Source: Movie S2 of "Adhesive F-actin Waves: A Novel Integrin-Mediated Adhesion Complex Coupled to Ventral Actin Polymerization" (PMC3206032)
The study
The authors use cultured mammalian cells, mainly the human osteosarcoma line U2OS, to ask whether actin polymerization at the ventral (substrate-facing) cell surface, away from the cell edge, is related to integrin-based adhesion to the extracellular matrix. Cells are plated on fibronectin-coated coverslips and filmed live.

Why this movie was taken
Most of the study's imaging uses TIRF microscopy, which shows only a thin layer (about 150 nm) next to the coverslip. This movie was taken with widefield epifluorescence instead, as a comparison. It shows a U2OS cell expressing F-tractin-tdTomato, which binds actin filaments, and αV integrin-EGFP, a fibronectin receptor subunit. No drug treatment is mentioned. Layout: F-tractin alone in grey (top left), integrin alone in grey (top right), merge with F-tractin red and integrin green (bottom left), clock in min:sec (bottom right). One frame every 20 s, from 00:00 to 15:00. Scale bar 10 µm.

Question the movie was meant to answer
In epifluorescence, how do the F-actin and integrin signals change over time across the cell, where, and how do the two relate in space and time?

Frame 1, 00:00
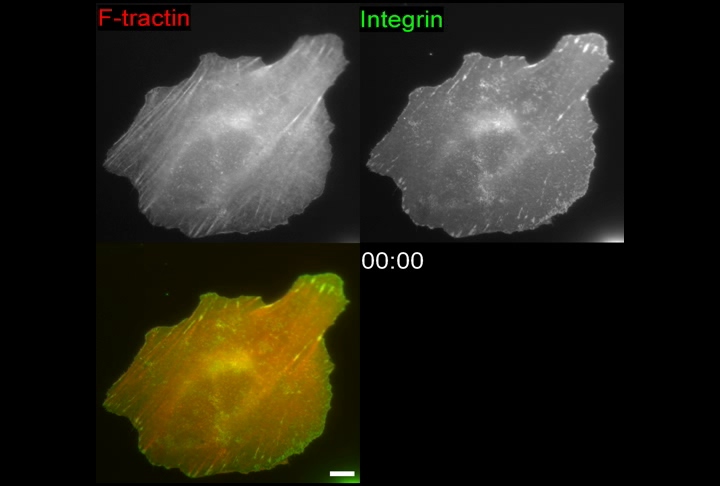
A single U2OS cell is spread and anchored on fibronectin, its contractile actin cytoskeleton coupled to the matrix through integrins. αV integrin pairs with a β subunit to bind fibronectin outside the cell. Inside, adaptors such as talin and vinculin link it to actin, and myosin II tension on that actin helps adhesions mature.

That arrangement is visible now: F-tractin marks parallel stress fibres along one flank and a long bundle on the opposite side. Elongated integrin streaks, typical of focal adhesions, lie along or at the ends of several bundles, and are especially large in the broad protrusion. Integrin also outlines much of the cell margin.

Away from the edge, integrin forms many small patches beneath the cell body, most without an obvious stress fibre. These could be small ventral adhesions, clathrin-associated clusters or vesicles; one frame cannot tell. Both markers are bright beside the dim nuclear region, where integrin probably includes a secretory or endosomal pool, although widefield also sums signal through the thicker cytoplasm there.

The test is whether actin assembles transiently at the ventral surface, away from the edge, and whether integrin gathers or disperses before, with or after it. Small F-tractin puncta already dot the nuclear region, close to a line of bright integrin clusters, so some ventral actin foci may be under way. No band or wave stands out yet, and dynamics need later frames.

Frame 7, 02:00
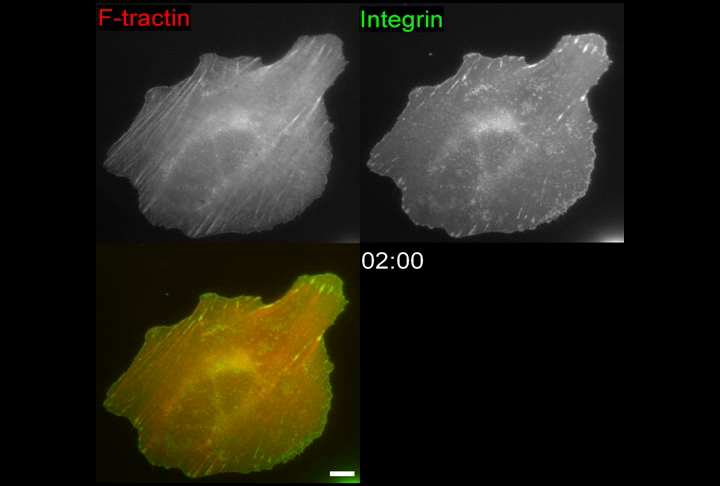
The cell is now assembling F-actin locally beneath its body, away from the edge. Between the flank stress fibres and the perinuclear region, F-tractin puncta emerge by about 00:40, gather into a short irregular band by 01:00 and persist at 02:00. A few αV integrin clusters already lay beside this area, but the dense integrin band forms later: it is half built only at about 01:20, some 40 s after the actin, and is still strengthening at 02:00. Actin therefore appears to assemble first and integrin to gather along it, though order alone does not prove causation. Branched, probably Arp2/3-driven, polymerization would fit puncta without a contractile bundle.

Fainter F-tractin puncta also gather along the flank-facing side of the nucleus late in the interval, and a row of them lies beneath the nucleus, where a matching row of integrin dots is beginning to sharpen. The scattered actin puncta and the central integrin line seen at 00:00 weaken, so ventral contacts are being remodelled within minutes. The main stress fibres and large peripheral adhesions persist, arguing against whole-cell contraction or detachment.

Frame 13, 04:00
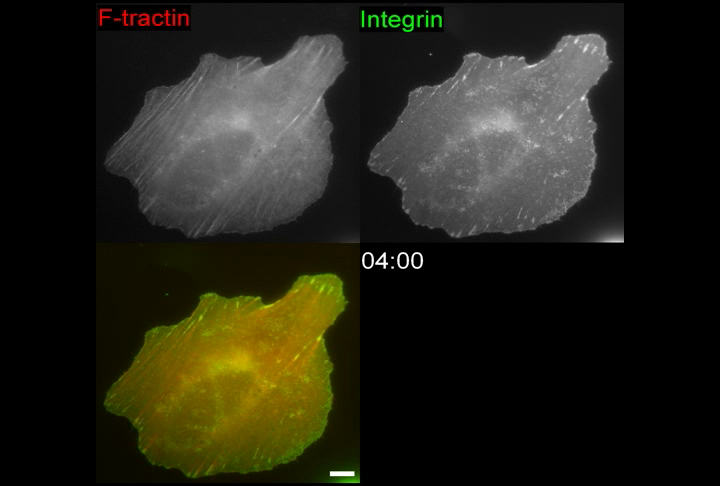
The ventral actin assemblies are proving transient, and integrin peaks as they go. The F-tractin band between the flank stress fibres and the perinuclear region shrinks to a focus at its flank end from about 02:40, halves by about 03:10 and is gone by 04:00. Its αV integrin cluster does the opposite, brightening to a peak at 02:40 to 03:20 while the actin is failing, and it has lost less than half of that by 04:00. Integrin here both follows and outlives the actin, by about a minute.

Meanwhile, F-tractin puncta build beside the nucleus near the long bundle from about 02:20. By 03:00 to 03:40 they also appear across that bundle, toward the nearby margin, and the first group dims by 04:00. Integrin patches there are still strengthening late in the interval, the same order again. This outward shift could be a spreading wave of assembly and disassembly, or separate foci firing in turn.

Integrin also strengthens along the nucleus's flank-facing side, after the actin puncta there peaked near 02:00, and a row of integrin dots beneath the nucleus sharpens as its actin puncta fade. Stress fibres and peripheral adhesions barely change, so the turnover is local, probably rapid branched-actin assembly and disassembly rather than myosin-driven remodelling.

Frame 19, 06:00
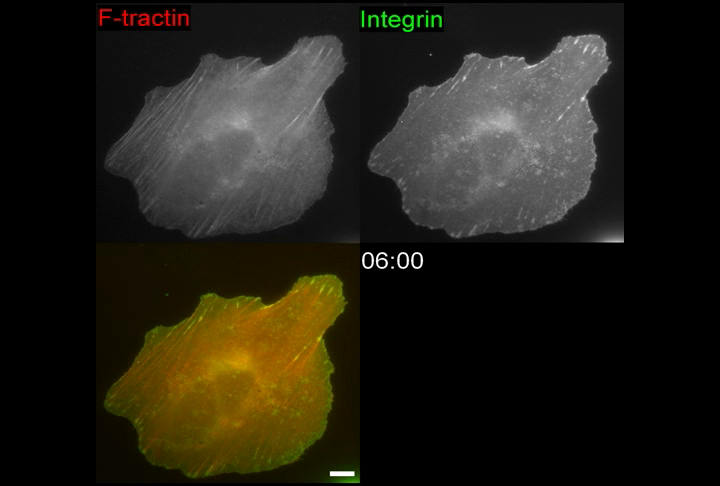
The cell starts another set of local actin assemblies beneath its body, mostly on ground next to that already used. By 04:20 to 05:00, F-tractin puncta appear on the flank-facing side of the nucleus, and αV integrin begins to gather at that spot only as they peak, reaching its own maximum near 06:00. Below the first long-bundle foci, actin puncta spread from about 04:40 and by 06:00 form a speckled line running from the bundle toward the nearby margin, some 8 µm from the earlier foci. A further actin focus at the lower nuclear border brightens from 05:00, and a compact integrin cluster builds there from 05:20 to become one of the brightest ventral contacts.

Older sites are dispersing. The integrin cluster left by the first actin band is nearly gone by about 05:20, roughly a minute and a half after its actin. The displacement of successive actin foci near the bundle suits assembly that advances across the membrane better than repeated firing at one spot. Lacy integrin patches near the protrusion's base keep their place and shape, without actin foci, so they behave differently. Stress fibres and peripheral adhesions remain in place.

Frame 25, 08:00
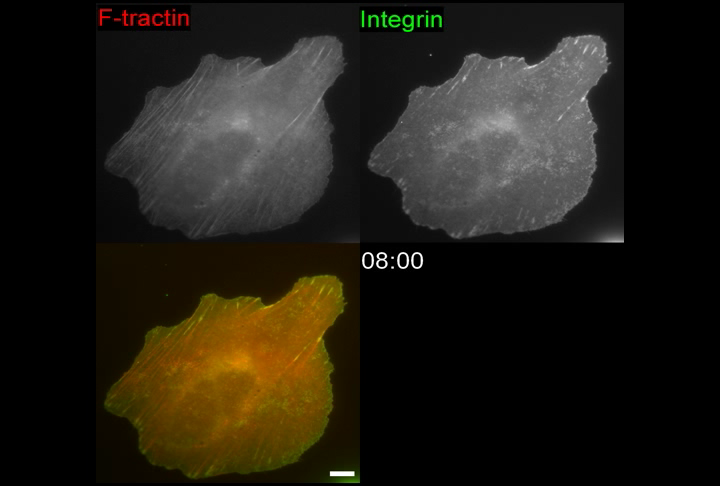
The cell is taking apart one ventral actin patch while its integrin stays behind. The F-tractin speckles between the long bundle and the nearby margin are strongest around 06:00 to 06:40, then thin out and are mostly gone by about 07:20. αV integrin there is still rising, peaks near 07:20 and remains clustered at 08:00, when it looks more scattered toward the margin. The compact integrin cluster at the lower nuclear border likewise peaks at about 07:00 to 07:20, more than a minute after its actin focus, and then starts to loosen. This repeats the earlier lag at two more sites: actin probably depolymerizes once its nucleation signal ends, while integrins still bound to fibronectin disperse more slowly.

On the opposite side of the nucleus, F-tractin puncta shift toward the flank stress fibres and by 08:00 form a speckled band there. This is new ground, well over 10 µm from the first band's site, which stays actin-poor. Integrin gathers in the new band within about a minute of the actin, so this region is entering its own assembly phase. Stress fibres and peripheral adhesions hold steady, again separating this turnover from the contractile system.

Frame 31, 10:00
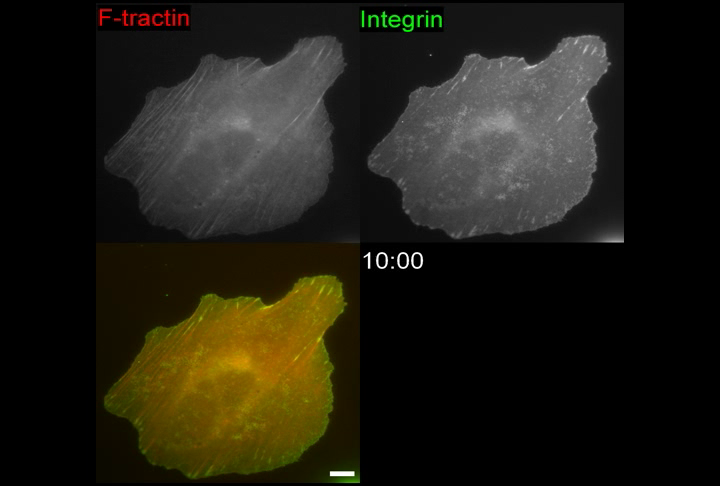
The cell is moving its ventral actin and adhesions on to fresh membrane, with integrin again gathering after actin. From about 08:20, F-tractin puncta form an arc between the lower nuclear border and the cell margin, beyond the patch that died at 07:20, and it is clear at 09:00 to 10:00. αV integrin condenses into bright clusters along this arc from about 09:00. Next to it, the compact integrin cluster at the nuclear border and the patches between the long bundle and the nearby margin disperse, as earlier clusters did once their actin had gone.

Between the nucleus and the flank stress fibres, the speckled F-tractin band remains, and weak puncta now reach in among the stress fibres. Integrin clusters stay strong in the band and start to appear among the fibres too, so here as well the paired assembly is spreading outward from the nucleus. Foci along the lower nuclear border, by contrast, keep their places, and their dimming is no more than general bleaching; they may be a longer-lived actin pool. The short life of the ventral integrin clusters may mean they never gain the tension that stabilizes the peripheral adhesions, which persist.

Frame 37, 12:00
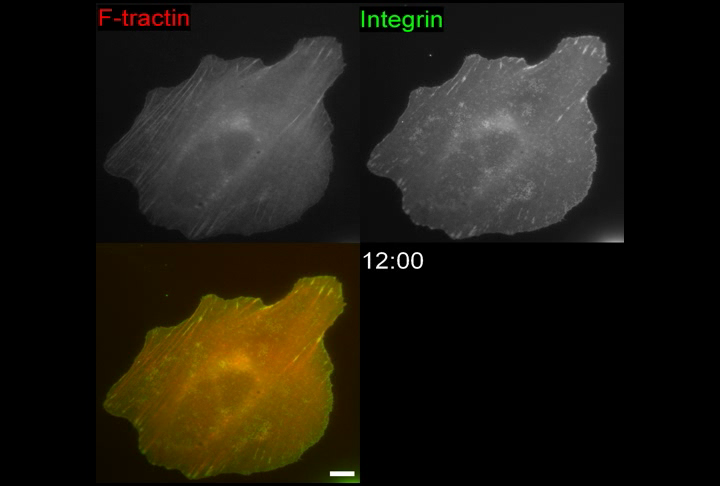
The cell pushes its lower ventral actin still closer to the margin, and integrin builds a lacy patch on it. F-tractin speckles regroup beyond the 10:00 arc and form a short band at about 11:00 to 12:00, just above the inner ends of small stress fibres. αV integrin gathers into a dense, lacy patch in the same place from about 10:40 and is still strong at 12:00, so this patch does have its own actin, faint against the widefield haze. Since 05:00 the actin in this zone has moved about 13 µm toward the margin, roughly 2 µm per minute, with integrin behind it. That suits an advancing front of assembly and disassembly, though separate foci firing in sequence could look alike.

Between the nucleus and the flank stress fibres, the F-tractin speckles fade while integrin stays as fewer, coarser spots. Among the flank fibres themselves, both markers rise toward 12:00. The foci along the lower nuclear border persist. Near the base of the protrusion, lacy integrin patches present from the start remain, without resolved actin foci. Peripheral adhesions and stress fibres stay in place, so the cell is probably redistributing integrin locally rather than loosening its overall attachment.

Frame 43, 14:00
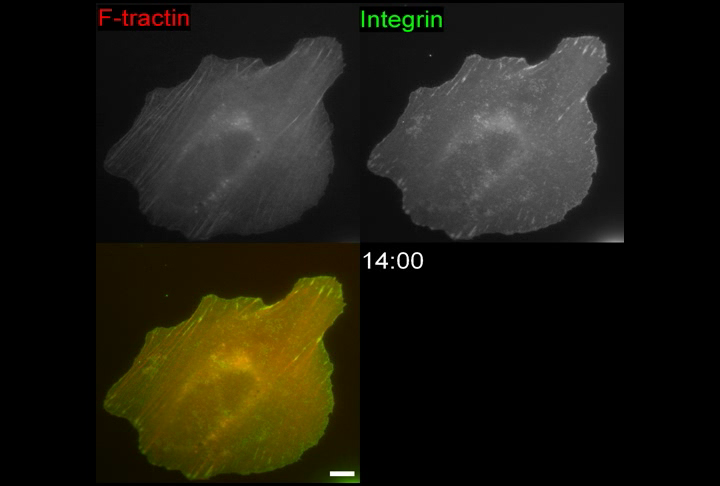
The cell is starting new ventral actin assemblies while it dismantles the integrin patch left from the previous phase. Between the long bundle and the nearby margin, the actin has gone by about 12:40; the lacy αV integrin patch is strongest around 12:20, loosens after 13:00 and is reduced to scattered spots by 14:00. Integrin again outlasts its actin there by a minute or more.

Along the lower nuclear border, F-tractin foci that have been present for minutes brighten from about 13:00, and integrin gathers around them only toward 14:00. Others sharpen around the bright perinuclear region. Near the concave margin beside the protrusion, a bright actin focus stands out at 12:40 to 13:20 and a compact integrin spot grows there at 13:00 to 14:00, the same order right beside the edge.

Among the flank stress fibres, integrin condenses into a compact cluster by 12:40 and opens into a lacy patch by 13:40, while F-tractin speckles are still raised. Patches at the protrusion's base hardly change. F-tractin's overall dimming is probably bleaching, so these brightening foci likely reflect real assembly. Peripheral adhesions and stress fibres persist.

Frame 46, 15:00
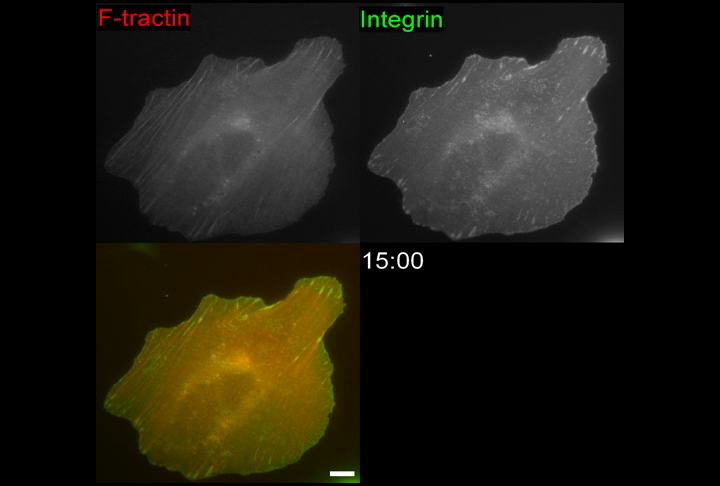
The cell ends the movie still cycling its ventral contacts. At about 14:40, new F-tractin puncta appear between the concave margin and the perinuclear region, beside the site of the first band, which had been actin-poor since about 04:00; integrin there is only beginning to rise at 15:00. The αV integrin patch already built near the concave margin stays compact, although its own actin focus has gone. Along the lower nuclear border, F-tractin foci weaken a little while integrin around them peaks at about 14:40. The integrin cluster among the flank stress fibres loosens into scattered spots after its actin fades, and remnants between the long bundle and the nearby margin thin further.

Across 15 minutes, actin foci come and go locally, and integrin gathers most strongly 40 to 60 s later, then lingers. Because widefield is far less sensitive than TIRF to membrane height, these changes probably reflect real assembly and clustering rather than the membrane approaching the coverslip. Causation remains untested here. Peripheral adhesions and stress fibres persist throughout, so the cell remodels ventral contacts without losing its main anchorage.

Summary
The U2OS cell is held to fibronectin by αV integrin adhesions at its periphery, many of them tied to stress fibres, and these main anchors last throughout. Beneath the cell body it runs a faster system. F-tractin foci, probably branched actin, assemble for a minute or more and then disperse, and small integrin clusters form after them and linger. The first actin band formed between the flank stress fibres and the nucleus at about 00:40–02:20 and was gone by 04:00; its integrin peaked at 02:40–03:20 and was nearly gone by 05:20. Beside the long bundle, actin arose from 02:20, then appeared step by step closer to the margin: a speckled line at 06:00–06:40, an arc at 08:20–10:00 and a short band at 11:00–12:00. Integrin followed each, ending in a lacy patch that was strongest at 12:20 and scattered by 14:00. On the flank side a similar pair of signals spread from the nuclear edge (04:40) to the stress fibres (08:00–13:40). The cell thus redistributes ventral contacts without losing its main anchorage, probably sampling the matrix.

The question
Largely answered. Both markers change locally under the cell body within minutes, around the nucleus, toward the flank stress fibres and beside the long bundle. Actin comes first: over the whole ventral interior, the integrin signal matches the actin signal best 40–60 s later, and integrin clusters also last longer. The companion TIRF movie shows the same order, with a lag of about 80 s. The clearest examples are the first band (00:40–05:20), the lower nuclear border (05:00–09:00), the patch beside the long bundle (06:00–09:00) and the lacy patch (11:00–14:00). Before actin arrives, integrin is usually near background; only the first band clearly began beside an existing cluster. Exceptions are the lacy patches at the protrusion's base, which stay all movie without actin foci, and foci along the lower nuclear border, which last many minutes. Because widefield signal is not confined to the coverslip, membrane approach alone is an unlikely explanation. Without perturbation, order does not establish causation.

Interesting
First, ventral actin tends to advance onto fresh membrane rather than refire in place. Near the long bundle it moved about 13 µm in 7 minutes, and only about a tenth of the active area showed a second actin episode. This could reflect an excitable nucleation wave with a recovery period. I am fairly sure of the shift there, less sure on the flank side, and unsure of the mechanism. Faster TIRF imaging of Arp3 and acute Arp2/3 inhibition would test it.

Second, the lacy integrin patches at the protrusion's base keep their pattern for 15 minutes, while ventral clusters elsewhere last a few minutes. They could be reticular αVβ5 or clathrin-associated adhesions, which lack talin and stress-fibre links, outlast focal adhesions and occur in U2OS cells, though fibronectin reduces them [PMC10225744]. I am fairly sure of the pattern and unsure of its identity. Imaging αVβ5, clathrin and talin together, with β3- or β5-specific blocking, would separate these.

Third, small integrin spots just inside the margin beyond the long bundle thin out, mostly after 05:00, from about 35% to 20% of that strip, while other margins do not lose them and large adhesions persist. Uniform bleaching would not do this, although a slight focus tilt could. Adhesions under low tension may turn over selectively; my confidence in that cause is low. Paxillin imaging with traction measurements and graded myosin inhibition would test it.

